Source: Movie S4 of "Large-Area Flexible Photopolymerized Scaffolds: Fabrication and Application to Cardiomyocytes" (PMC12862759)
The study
The authors use an ultrashort-pulse laser to write thin, flexible acrylic scaffolds, some sputter-coated with a nanometre-thin gold layer that can be laser-annealed to conduct electricity, and test how cardiomyocytes derived from human induced pluripotent stem cells interact with them.

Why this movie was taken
It is part of the live observation of cells seeded on Matrigel-coated scaffolds of different geometry and coating. The cells (PGP1 donor line) carry GFP on one allele of titin, a sarcomere protein, so the grey signal reports titin. No electrical stimulation is described for this movie. There are three side-by-side panels. The supplementary list names them in this order: hexagonal scaffold with 50 µm sides, noncoated; the same, gold-coated; gold-coated fibre scaffold. The panels carry no labels, so left-to-right order is assumed, and the coating of the left and middle panels is unsure. Scale bar 50 µm. Frame interval and day after seeding are not given for this file; the panels may not share a time base.

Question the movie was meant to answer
What movement, if any, do the titin-labelled cells show on each scaffold, and how does its timing compare between regions within a panel?

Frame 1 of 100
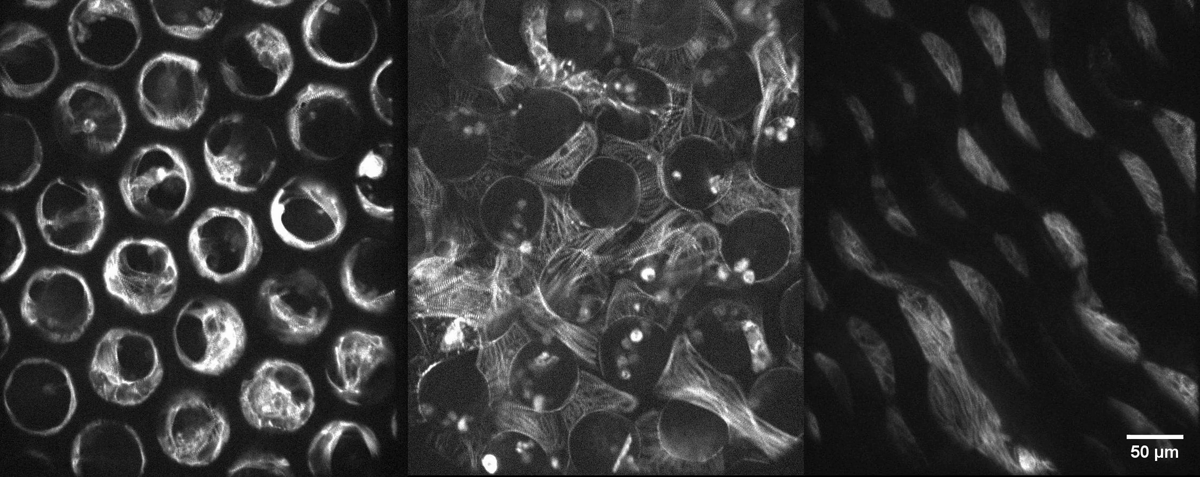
These are human iPSC-derived cardiomyocytes, and their contractile machinery is visible because GFP is fused to one titin allele. Titin spans each half-sarcomere from Z-disc to M-line, acting as a molecular spring, so regularly spaced titin bands mark assembled sarcomeres. In cardiomyocytes generally, an action potential raises cytosolic calcium, myosin pulls on actin and the sarcomeres shorten; gap junctions carry excitation to neighbours, while titin and the flexible support help restore length. With no stimulation described, any beating would probably be spontaneous, and its timing across regions would hint at how well cells are coupled.

The cells already hold organised myofibrils. In the left panel they line the pores as rings or partly fill them, with cross-striated bundles curving along the walls and dark scaffold between pores. In the middle panel striated cells spread between and around the pores, their bundles running in many directions; the bright round bodies are possibly rounded or dying cells. This contrast may be mostly focal depth: in the study's fixed Z-stacks of both hexagonal scaffolds, planes inside the pores show separate rings and planes at the scaffold surface show cells spanning between pores, so the left panel's cells could connect out of this plane. On the presumed fibre scaffold, cells are elongated between wavy dark tracks, with myofibrils mostly along their length. One frame cannot show whether any cell is contracting.

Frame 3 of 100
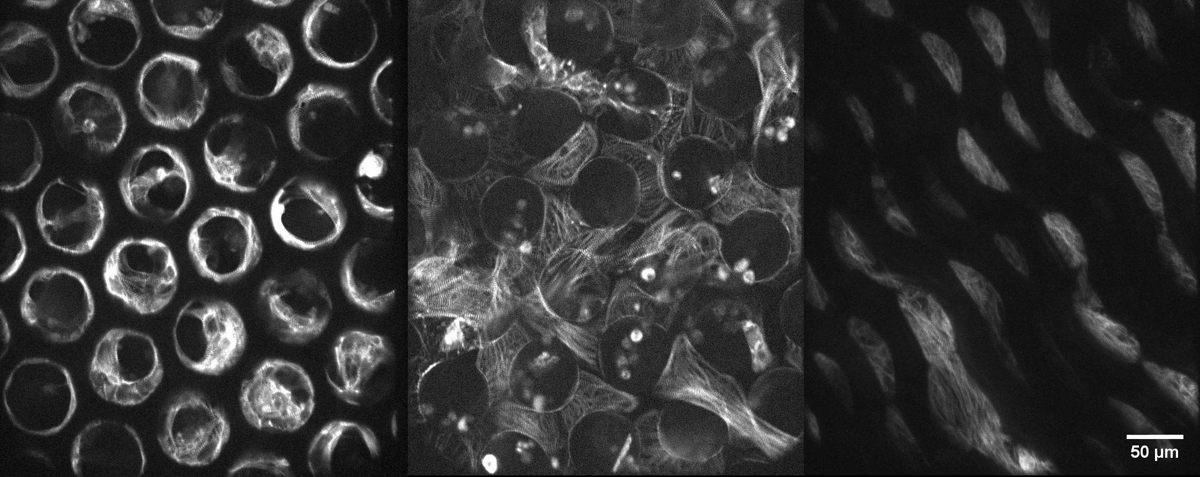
The cardiomyocytes appear to be at rest on all three scaffolds. The titin-marked rings and bundles in the pores, the striated cells spread between pores in the middle panel, and the elongated cells between the presumed fibres all hold their length and position, with no shortening beyond frame-to-frame flicker. Where striations are resolved, most clearly in the middle panel, they show no obvious change in spacing, so there is no sign that myosin is actively shortening these sarcomeres.

This would fit the pause between spontaneous beats, when calcium has been pumped back into the sarcoplasmic reticulum or out of the cell and thin filaments are largely switched off. It would fit equally well with cells that are not beating at all, and because the frame interval is unknown, three frames cannot separate the two. Nothing yet bears on timing or coupling between regions, but these positions give a provisional resting reference for judging later movement.

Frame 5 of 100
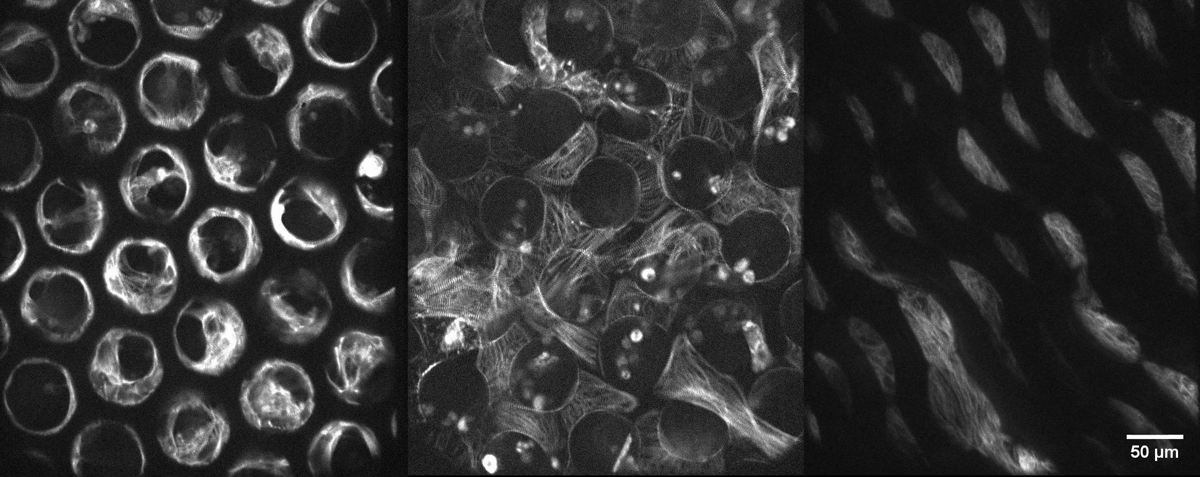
The cardiomyocytes in the left panel begin to contract. Their titin-marked bundles hold still through frame 4; at frame 5 the bundles inside many pores, most noticeably the partly filled ones toward the lower right, are subtly rearranged and softer, a change well above the frame-to-frame variation of frames 1 to 4. Pores far apart in the panel change in the same step, while outer rims shift less than the bundles inside them. That pattern would be expected if myofibrils were pulling against anchors on a stiff wall, so that shortening moves mainly the free inner edge; some of the softness could be tissue moving out of the focal plane or moving while the frame was taken. Rapid calcium release switching on myosin would probably drive it, although calcium is not reported here.

Cells in the middle panel and along the presumed fibres show no shortening and keep their layout, so they are between beats or not beating. With only the first part of one movement seen, neither its rhythm nor how closely pores are matched can be judged yet.

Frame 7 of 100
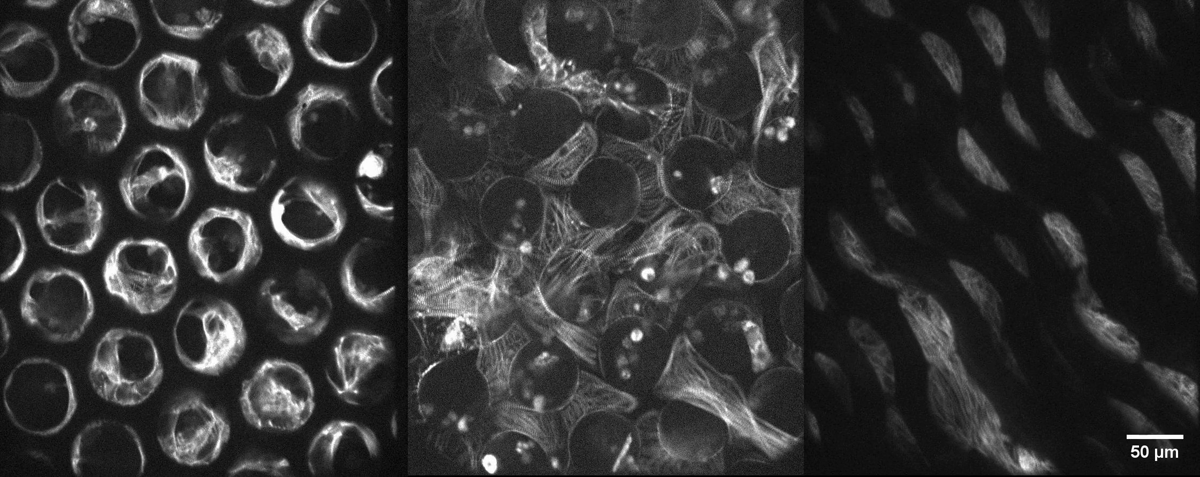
The left-panel cardiomyocytes are now fully contracted and the middle-panel cells are just starting. In the left panel the large step comes between frames 5 and 6: the soft arc in the faint lower-right pore becomes a short, dense bundle, tissue in the pores below gathers, and rings far across the panel narrow in the same step. They hold that shape through frame 7. Parts of several titin-marked rims also draw inward, by roughly 1 to 2 µm, so the wall-lining cells pull on their anchors as well as the free inner edges. Change of shape in many pores at once, without a shift of the whole field, argues for contraction over drift or refocusing.

In the middle panel, cells rest at frame 6 and move at 7. The broad cross-striated cell at the panel's edge leads in size: its border and inner bundles shift, titin signal rises at its inner end and part of its striation pattern blurs. Smaller movements appear in the same frame in striated strands on the far sides of the panel, so this is a panel-wide beat, with some cells perhaps dragged by others. The blur prevents a reliable reading of sarcomere spacing. Cells along the presumed fibres show no shortening, and timing between panels cannot be compared.

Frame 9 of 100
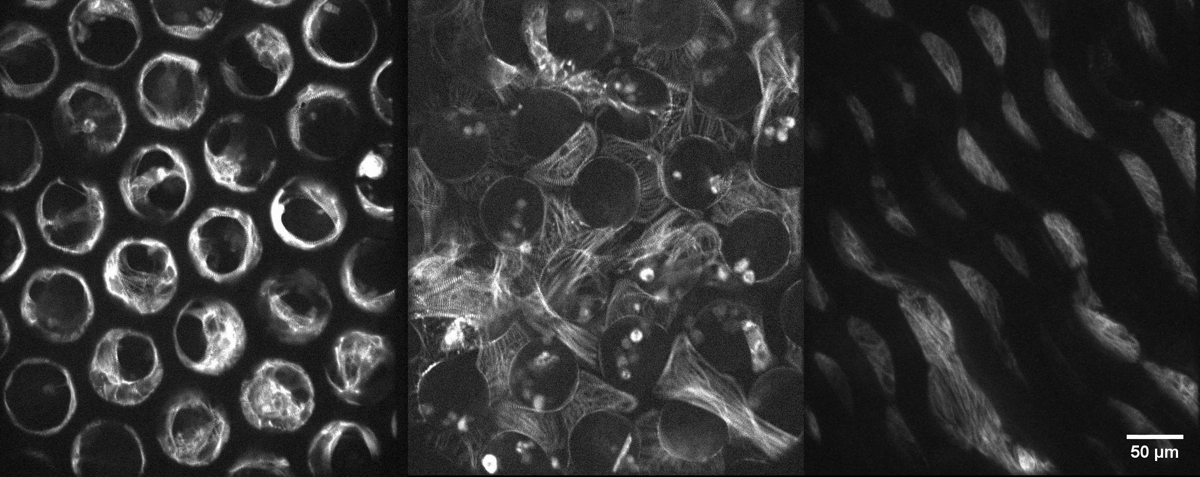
The left-panel cardiomyocytes relax, the middle panel passes its peak, and cells along the presumed fibres now contract. Between frames 7 and 8 the dense titin-marked bundle in the faint lower-right pore of the left panel spreads back into a longer, softer arc, and the bundles in the pore below open around a small gap. By frame 9 these shapes match the rest before the beat. Release takes about one frame, no longer than shortening did; probably calcium falls, myosin lets go, and titin and the wall anchors restore length. Pores across the panel release in nearly the same step, suggesting similar timing but not proving electrical coupling.

In the middle panel, contraction peaks at frame 8 in the broad cell and in distant strands. The broad cell's striations are sharp again by 9, while myofibrils in a pore toward the far side are still well displaced, so release is not perfectly simultaneous. On the presumed fibre scaffold, cells at rest at frame 8 shift at 9 in many places together. Displacements are about 0.5 µm, up to about 1.5 µm, and differ in direction from cell to cell, as expected from myofibrils shortening between anchors, though movement of the flexible fibres could contribute.

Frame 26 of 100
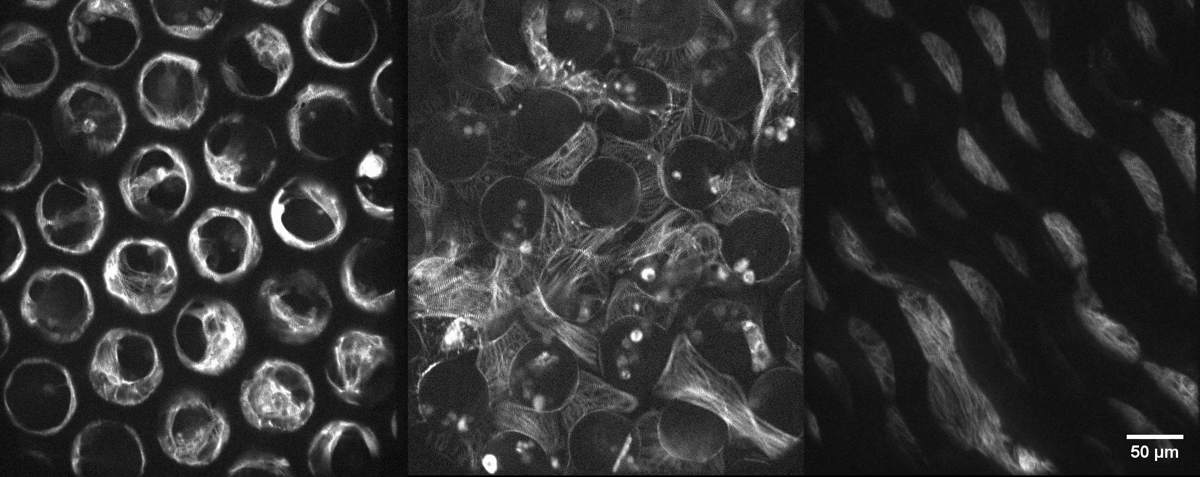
Cardiomyocytes on all three scaffolds beat in this interval and return to their resting layout. In the left panel, titin-marked bundles contract at frames 14 to 15 and again at 22 to 24. At the second beat they rest through 21, are most of the way to full shortening at 22 and most compact at 23: the soft arc in the faint lower-right pore becomes a short, dense bundle, and tissue in the pore beside it draws inward. They are about half released at 24 and nearly at rest by 25. Calcium release followed by removal probably drives this, with titin and the wall anchors aiding recoil. Peaks near 6 to 7, 14 to 15 and 23 give an interval of about eight frames.

Pores across the left panel tighten and release within a fraction of a frame of each other, so shared pacing is plausible, though coupling is unproven. Middle-panel cells contract together at 20 to 21, about thirteen frames after their previous beat, most strongly in the broad striated cell. Cells along the presumed fibres relax after frame 9 and contract once more at 19, a small movement completed in about two frames. At frame 26 all three panels match their layout before the first beats, so beating leaves no visible lasting displacement.

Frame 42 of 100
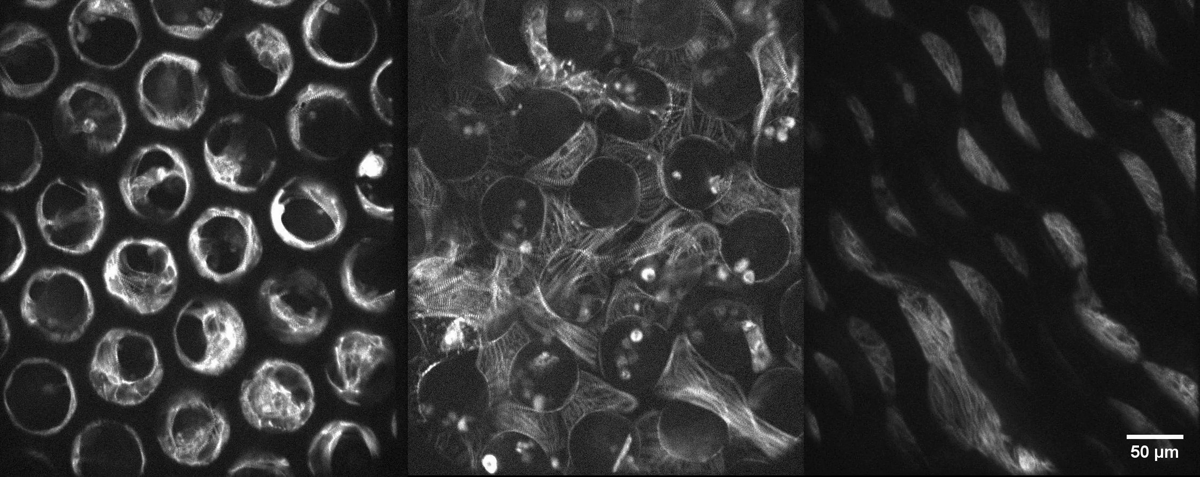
The cardiomyocytes keep beating on all three scaffolds, each panel at its own interval in frames. In the left panel, titin-marked bundles contract at frames 31 to 32 and again at 39 to 40, with rest between. The second cycle shows the phases well: at rest at 38, fully shortened at 39, when the arc in the faint pore is a short, dense bundle and myofibrils in the two pores below draw together, held at 40, and largely released by 41. Shortening and release each take about one frame, separated by a brief hold. This would fit a rapid calcium rise, a short plateau of crossbridge activity and calcium removal, but the frame spacing is too coarse to compare their speeds.

Pores across the panel step together at 39, as expected if they share a pacemaker or are coupled outside this plane. Peaks near 6 to 7, 14 to 15, 23, 31 and 39 to 40 give a steady interval of about 8.2 frames. Middle-panel cells, near and far from the broad cell, contract together at 33 to 34. Cells along the presumed fibres contract at 28 to 29 and at 38, keeping their spacing of nine to ten frames. At rest, the myofibril layout matches frame 26 in every panel.

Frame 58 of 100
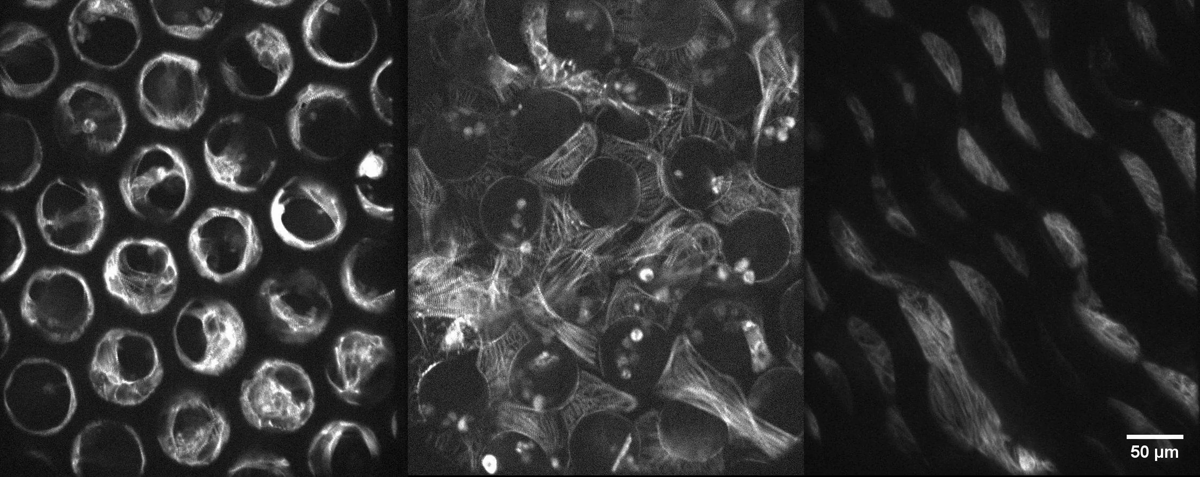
The cardiomyocytes hold their rhythm on all three scaffolds and return to the same resting shapes, so repeated beating is not visibly remodelling their myofibrils or loosening their hold on the pore walls. In the left panel, titin-marked bundles contract at frames 47 to 49 and again at 56 to 57. In the second beat they rest at 54, begin to gather at 55, are compact at 56 and 57, and have nearly recovered at 58. Pores across the panel tighten together, supporting shared pacing or coupling out of this plane, though not proving either. The interval stays at about eight frames.

In the middle panel, cells contract at 45 to 46 and are contracted again at frame 58 after resting through 57. At 58 the broad striated cell's border and inner bundles are displaced and titin signal rises at its inner end, while strands on the far sides of the panel move in the same frame; the spacing is twelve to thirteen frames. Cells along the presumed fibres contract at 48 and again at 57 to 58. Their displacements are small but recur in every bright cell at the same step, so these cells are beating and probably share a driver.

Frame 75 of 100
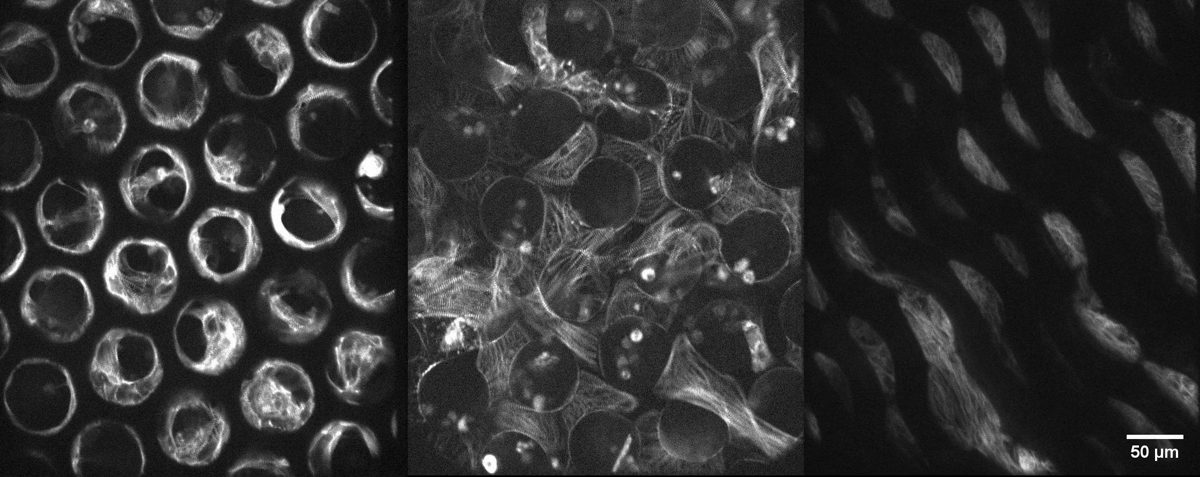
The cardiomyocytes contract again in each panel and return to their earlier resting layout, so the tissue keeps its rhythm without visible remodelling. In the left panel, titin-marked bundles contract at frames 64 to 65 and at 72 to 73, with rest between. In the second beat they start to gather at 71; at 72 the arc in the faint pore is compact and myofibrils in the two pores below draw together. They hold this shape at 73 and have nearly recovered by 74 to 75. Peaks still come about every eight frames, and the shared step across pores still suggests a common pacemaker or coupling.

In the middle panel, the contraction seen at 58 continues at 59 and is over by 60. The cells then rest until 69 and contract again at 70 to 71: the broad cell's border and inner bundles shift and distant strands move with it, and they are largely released by 72. The resting striations are therefore sharp again at 73 to 75. The long rest and short contraction, about twelve to thirteen frames apart, are what slow spontaneous pacing would give. Cells along the presumed fibres contract at 67, again within about a frame and all together.

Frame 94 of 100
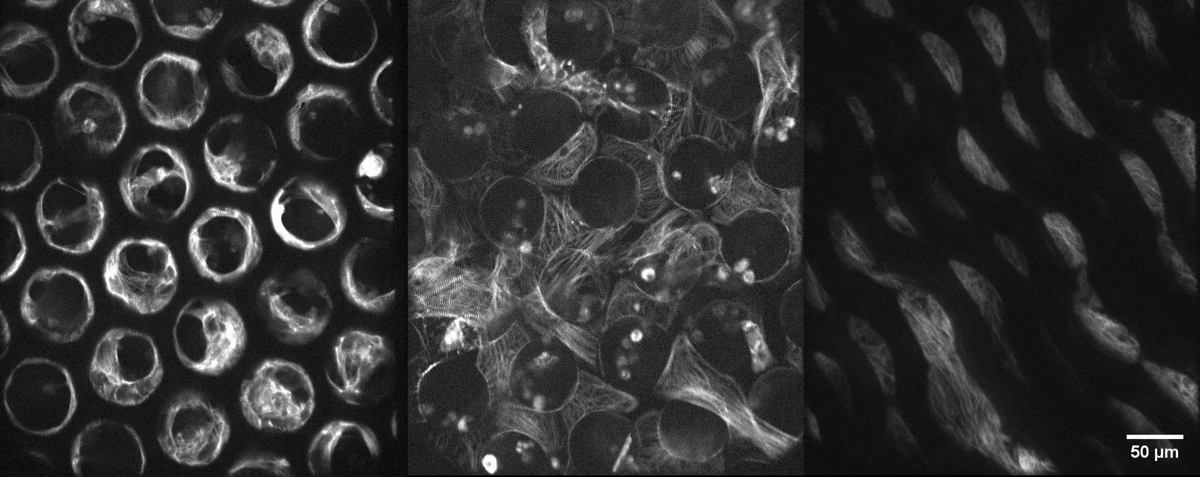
The cardiomyocytes keep the same pace and the same resting layout on all three scaffolds, so they are still beating without visible fatigue or remodelling. In the left panel, titin-marked bundles contract at frames 80 to 81 and again at 88 to 89. In the second beat they rest at 86, have barely begun at 87, and at 88 the arc in the faint pore is dense and short while pores across the panel tighten in the same step. They stay fully shortened at 89, are mostly released at 90, and rest from about 91 to 94. The interval remains close to eight frames, which fits one steady driver, with coupling still unproven.

In the middle panel, the broad cell and strands far from it contract at 82 to 83, with a small remainder at 84, then rest through 94. That is again twelve to thirteen frames after the previous beat. A pore toward the far side peaks slightly later than the broad cell, possibly a conduction delay or passive drag by neighbours. Cells along the presumed fibres contract at 76 to 77 and at 86, keeping an interval of nine to ten frames.

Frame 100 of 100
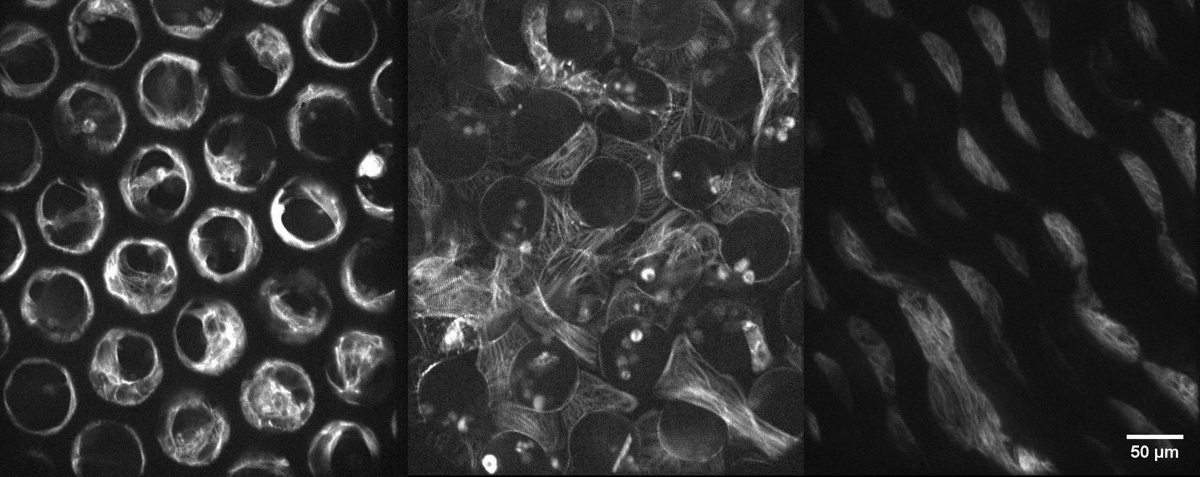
The cardiomyocytes in every panel beat once more before the movie ends. In the left panel, titin-marked bundles rest at frames 94 and 95, then shorten within one frame: at 96 the arc in the faint pore is short and dense, and myofibrils in the two pores below gather too. They are fully shortened at 97, about half released at 98 and back at rest by 99 to 100. This comes eight frames after the previous beat, in step with every earlier one, so the rhythm is steady at about 8.2 frames. The shared step across pores again suggests common pacing.

In the middle panel, the broad cell contracts at 95 to 96 and is largely recovered by 97, twelve to thirteen frames after its beat at 82 to 83. Strands on the far sides of the panel move in the same frames, by less, so activity is panel-wide even though displacement is largest around the broad cell. Cells along the presumed fibres contract at 96 and relax by 97 to 98, ten frames after their beat at 86. At frame 100 all three panels are at rest, with myofibrils laid out as at the start.

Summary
These human iPSC-derived cardiomyocytes beat on all three scaffolds, spontaneously as far as the background tells us. In cardiomyocytes generally, each action potential releases calcium, myosin shortens the sarcomeres, and calcium removal, with titin recoil, lets them lengthen. Calcium and voltage were not recorded here.

In the left panel, twelve beats come every 8.2 frames, at frames 6, 14, 23, 31, 39, 48, 56, 64, 72, 80, 88 and 97 or within a frame of these. Myofibrils gather within the pores by about 1 µm typically and 3 µm at most places' upper limit, and parts of several titin-marked rims pull inward too. Shortening and release each take about one frame, with a short hold between.

In the middle panel, eight beats come every 12.5 frames, at 7 to 8, 20 to 21, 33 to 34, 45 to 46, 58 to 59, 70 to 71, 82 to 83 and 95 to 96. The broad striated cell moves most, but cells across the panel move in the same beats.

Cells along the presumed fibres beat ten times, every 9.6 frames, near 9, 19, 28, 38, 48, 57, 67, 77, 86 and 96. Their displacements are small, about 0.5 µm and up to 1.5 µm, and brief. Resting layouts were unchanged by frame 100.

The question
The titin-labelled cells contract rhythmically on every scaffold, and within each panel all sampled regions follow one rhythm. Timing is close but not identical. In the left panel, pores differ by up to about half a frame, the same pores early or late at every beat, with no clear direction of spread. In the middle panel, a pore toward the far side and tissue next to it trail the broad cell by about a third of a frame. Among the fibre cells, most agree within about 0.2 frame and one trails by about 0.3. These offsets could be conduction delay, differences in contraction shape or passive dragging. Rates in seconds, and comparisons of rate between panels, need the missing frame intervals. One recording per scaffold, with uncertain panel identity and probably different focal depths, cannot attribute differences to geometry or gold.

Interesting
First, left-panel pores contract together although dark scaffold separates them in this plane. The study's fixed Z-stacks of such scaffolds show striated cells spanning between pores near the surface, and its larger noncoated field also tightens almost everywhere at once, so tissue bridges out of this plane are a likely path for excitation. Mechanical pulling remains possible. The shared timing is secure, the cause is not. Connexin-43 staining, faster calcium imaging and a gap-junction blocker would help.

Second, the middle-panel broad cell repeats a two-step displacement: titin signal rises between its edges, then the bright lower band shifts about one frame later. This could reflect sequential activation of neighbouring myofibrils, or one cell's shortening followed by passive drag. The repetition is convincing, the interpretation tentative. Fast calcium imaging with sarcomere tracking could separate these.

Third, the shape of the beat differs. Left-panel cells stay shortened for about a quarter of each cycle, middle-panel and fibre cells for about an eighth, a comparison that does not need the frame interval. Faster pacing, longer calcium transients or looser mechanical restraint inside the pores could explain it. I am fairly confident of the difference here, not of its cause. Pacing all scaffolds at one rate with simultaneous calcium imaging, at matched depth, would test these.

